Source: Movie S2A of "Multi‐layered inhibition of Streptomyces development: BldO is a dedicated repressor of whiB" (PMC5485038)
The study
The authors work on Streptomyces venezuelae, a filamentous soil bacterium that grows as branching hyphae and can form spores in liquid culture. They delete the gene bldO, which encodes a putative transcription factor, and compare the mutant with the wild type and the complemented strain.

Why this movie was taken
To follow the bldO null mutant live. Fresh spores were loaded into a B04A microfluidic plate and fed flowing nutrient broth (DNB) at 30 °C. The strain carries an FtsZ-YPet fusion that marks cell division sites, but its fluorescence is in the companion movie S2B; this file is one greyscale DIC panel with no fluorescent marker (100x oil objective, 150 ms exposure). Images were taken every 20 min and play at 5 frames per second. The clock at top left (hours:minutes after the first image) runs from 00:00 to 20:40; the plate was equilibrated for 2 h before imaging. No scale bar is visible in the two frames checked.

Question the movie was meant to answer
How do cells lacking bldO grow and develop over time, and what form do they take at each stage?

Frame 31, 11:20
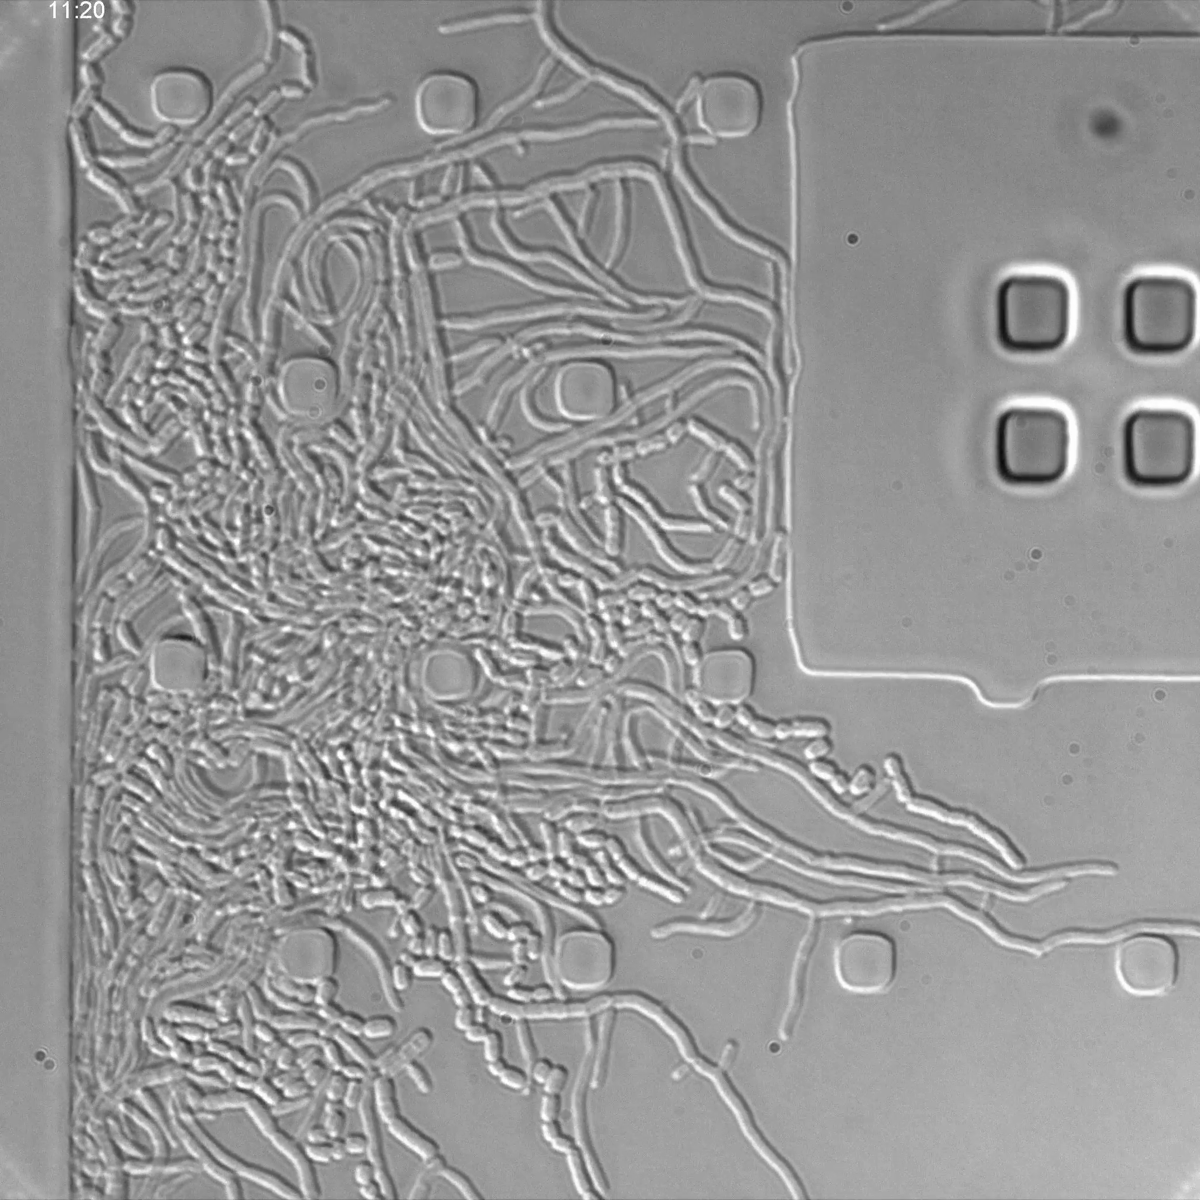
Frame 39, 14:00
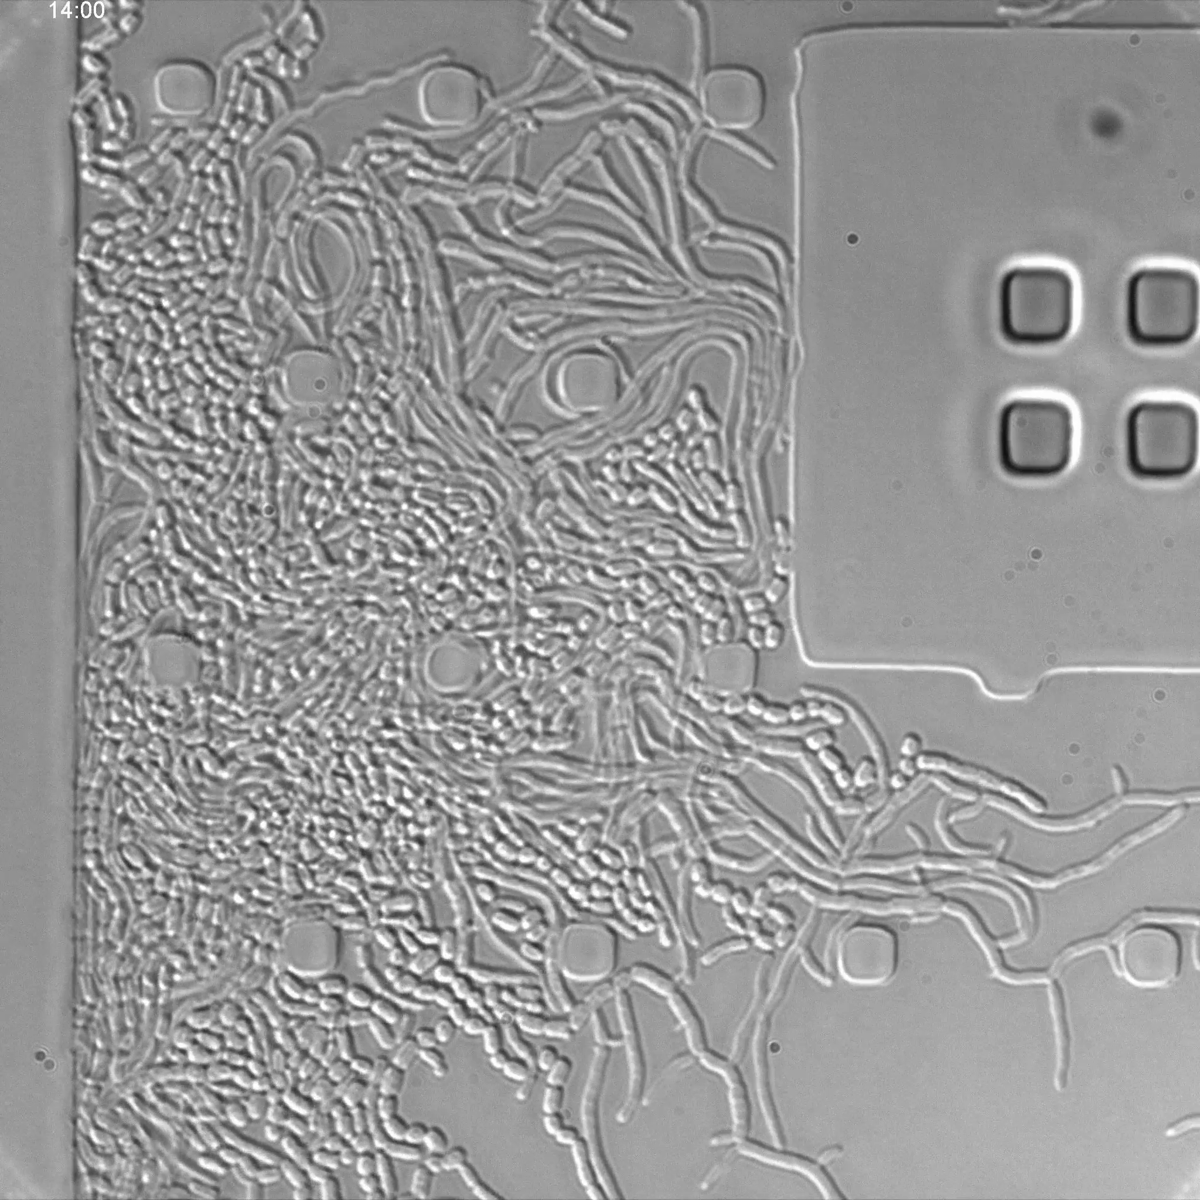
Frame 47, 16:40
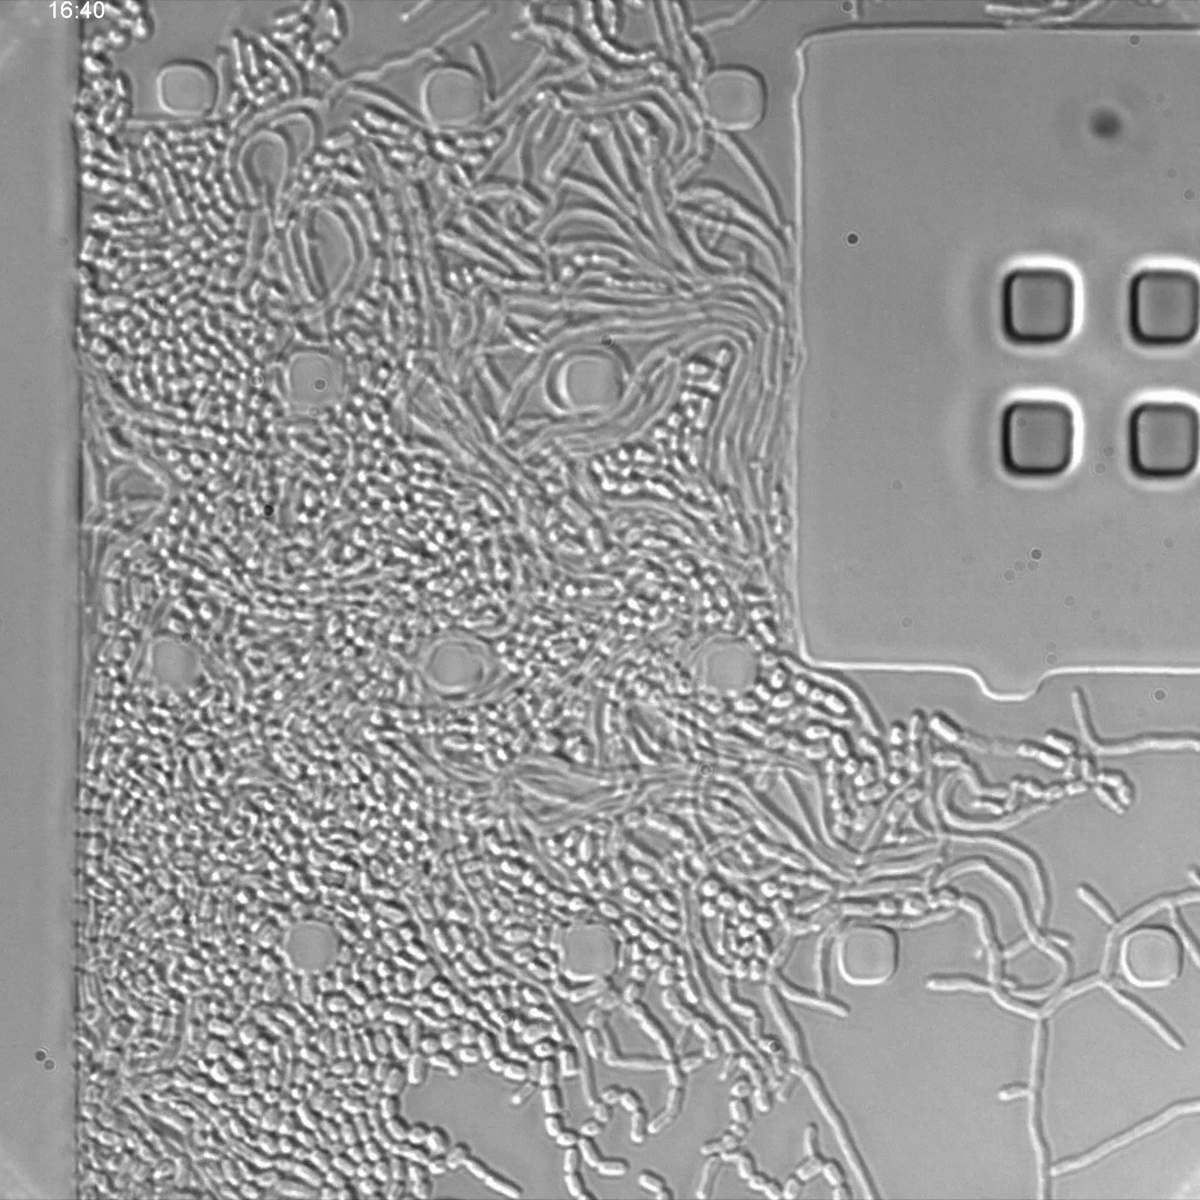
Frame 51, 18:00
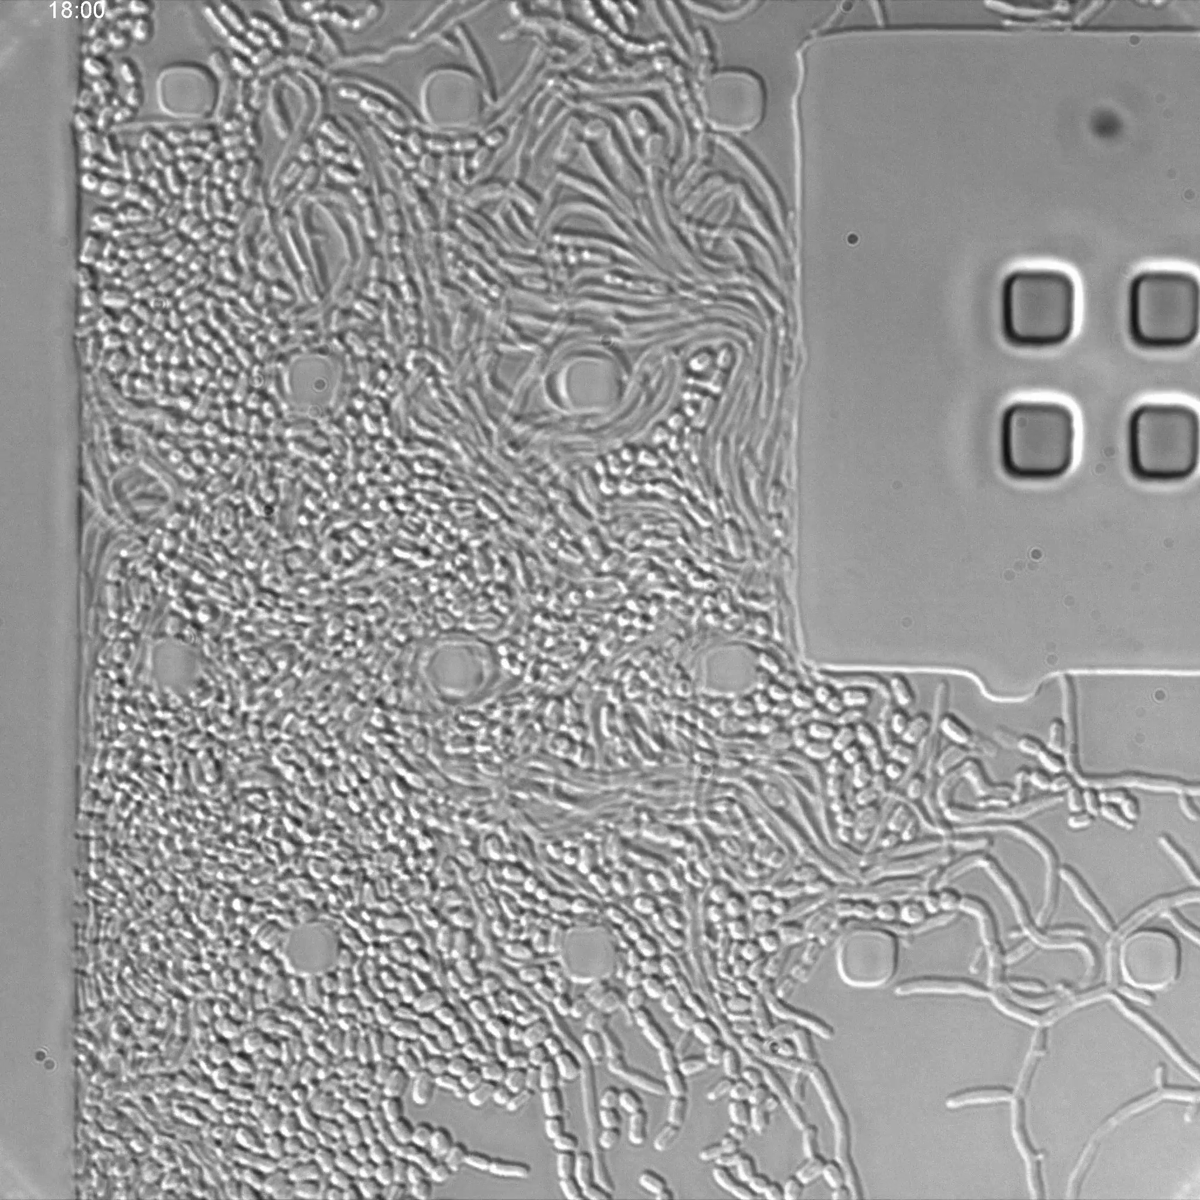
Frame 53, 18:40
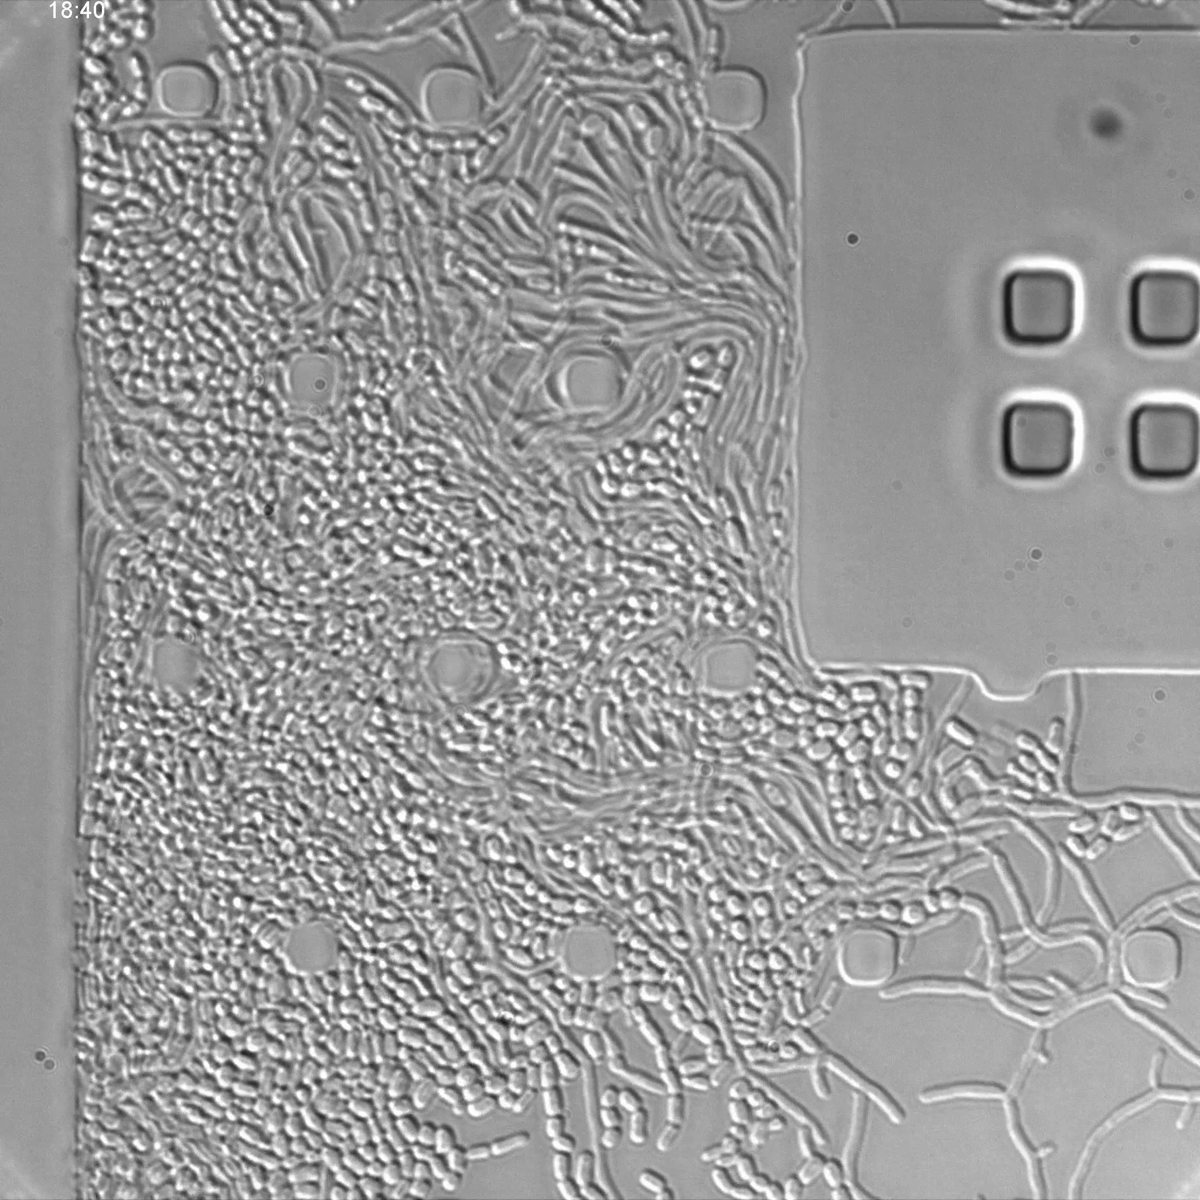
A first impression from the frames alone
An old, aligned bundle resists visible conversion for hours. Seen: branches that formed around 07:00 to 09:00 gather into parallel hyphae against the inner wall and stay largely smooth at 20:40, while ovoids fill the regions beside and below them. Younger marginal hyphae have already broken up. Inference: compression, confinement or local chemistry may block commitment. The hyphae may instead be divided but held in line so septa cannot hinge, or some may be inactive or lysed, since several look pale. These options mean very different things for what still controls sporulation without BldO.

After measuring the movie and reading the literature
Some mutant filaments had not become spores
In a Streptomyces mutant said to turn almost entirely into spores, one packed bundle of filaments was still smooth when the movie ended at 20:40, although two of the four filaments first touching or nearing the same wall had started spore division normally.

The cause of this pattern is untested: there is one bldO field, no viability or membrane dye, and no experiment varying compression.

In the bldO mutant most hyphae become chains of ovoid spore-like cells, but one bundle along the inner chamber wall had not done so when the movie ended. The first reader saw this correctly. The bundle keeps its parallel texture from 11:20 to 20:40 (coherence 0.69 to 0.70), while the pocket beside it falls from 0.70 to 0.48. It is only partly old: two hyphae reached the wall by frames 23-26, others grew in later, and a smooth one appears on the wall by the final frame.

The companion movie S2B shows FtsZ, which forms bright ladders in sporulating hyphae and scattered rings in vegetative ones. Of four hyphae at or near the wall at frame 25, two laddered (5.1 and 4.8 rings/100 px; mean signal 86 and 151) and two did not (2.5 and 1.1; signal 30 and 23). Later paths through the bundle carried 1.0-2.9 peaks/100 px, with no ladder-like run in 13 of 14 frames and one in 8 paths at frame 43. A bright ladder implanted in the same pixels was found in 75-100% of paths, a faint one in only 14-57%. Bright ladders held in line are thus unlikely; faint ones remain possible.

The wall did not prevent the start of sporulation in two of four hyphae. One hypha inside the parallel fan also laddered, and in the whiB-overexpression movie at least one aligned wall stretch became chains beside smooth neighbours. Late compression or depletion acting on later arrivals is not excluded. Nor is youth, since much of the bundle arrived late and age was not controlled.

My preferred reading, at about even odds, is that commitment varies between neighbouring hyphae or branches. In one hypha, one stretch brightened (34 to 98) and broke up while the next stayed near 37-47 and smooth at frame 37. This is a single pair, the border is only inferred to be a cross-wall, and ring density at frame 25 ran the other way (3.3 against 4.6).

The paper says essentially the entire biomass sporulated and development was complete in 15 h. Figure 3B shows the smooth region without comment. The movie shows a smooth minority at 20:40. Wild type is already reported as incomplete, so this is a modest new case of a known kind; I did not find it in the passages and abstracts read.

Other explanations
1. Younger tissue that has not yet had time (0.25). For: much of the bundle arrived after frame 29; U is younger than L. Against: T at the wall and L's wall part both formed by about frame 23, and L's side branches laddered within about 2 h of appearing. Not excluded for the later arrivals.
2. Wall contact, compression, alignment or local chemistry blocks commitment (0.12). For: the smooth patch coincides with the packed wall region. Against: 2 of 4 early hyphae at the wall area laddered, one mid-fan hypha laddered, and at least one S6 wall stretch converted; T and U were unladdered at frames 25-28 before dense packing. Late compression or depletion acting on later arrivals is untested.
3. Divided but held in line (0.07). For: faint ladders found in only 14-57% of implants; one streamline in frame 43 had a ladder-like run. Against: bright ladders would be found (75-100%) and are absent in 13 of 14 frames.
4. Dead or lysed (0.06). For: pale DIC; no viability test; haze may supply the bundle signal. Against: tips keep arriving and a new smooth filament appears by frame 59. Single dead hyphae are possible.

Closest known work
Nearest: PMC5485038 (source; opened in passages). Same movie; defines scattered rings versus ladders and notes incomplete sporulation in wild type. Left as new: the unmentioned smooth minority in bldO at 20:40, and mixed fates of neighbouring wall hyphae. 
PMC6428758 (BldC; opened in passages): same device and FtsZ-YPet, premature sporulation in a repressor mutant; leftover hyphae not described in the passages read. 
PMC11005364 (opened in passages): vegetative-like exploration in tandem with sporulation in S. venezuelae; colony scale on agar, and it requires sporulation repressors. 
PMC8748795 (SepX; opened in passages): cross-walls needed for coordinated development; wild-type Z-rings disassemble after about 2 h, so 20-min sampling should catch ladders. 
PMC7968930 (SepH; opened in passages): missing rings in ladders, and cites disassembling rings in dynAB mutants; different mutants. 
PMC4990651: abstract opening only.

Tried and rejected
Wall block as the initial cause; bright ladders held in line (faint ones not excluded); whole-bundle lysis (judged unlikely, no direct test); spot density as evidence (confounded by haze, fading spore rings and the soft frame 47). An aborted ladder in T mid: withdrawn, because peak counts do not decline steadily (7, 6, 4, 5, 4, 7, 6 in frames 25-31), only the brightest ring weakens, and the fixed path may miss the hypha as it moves.

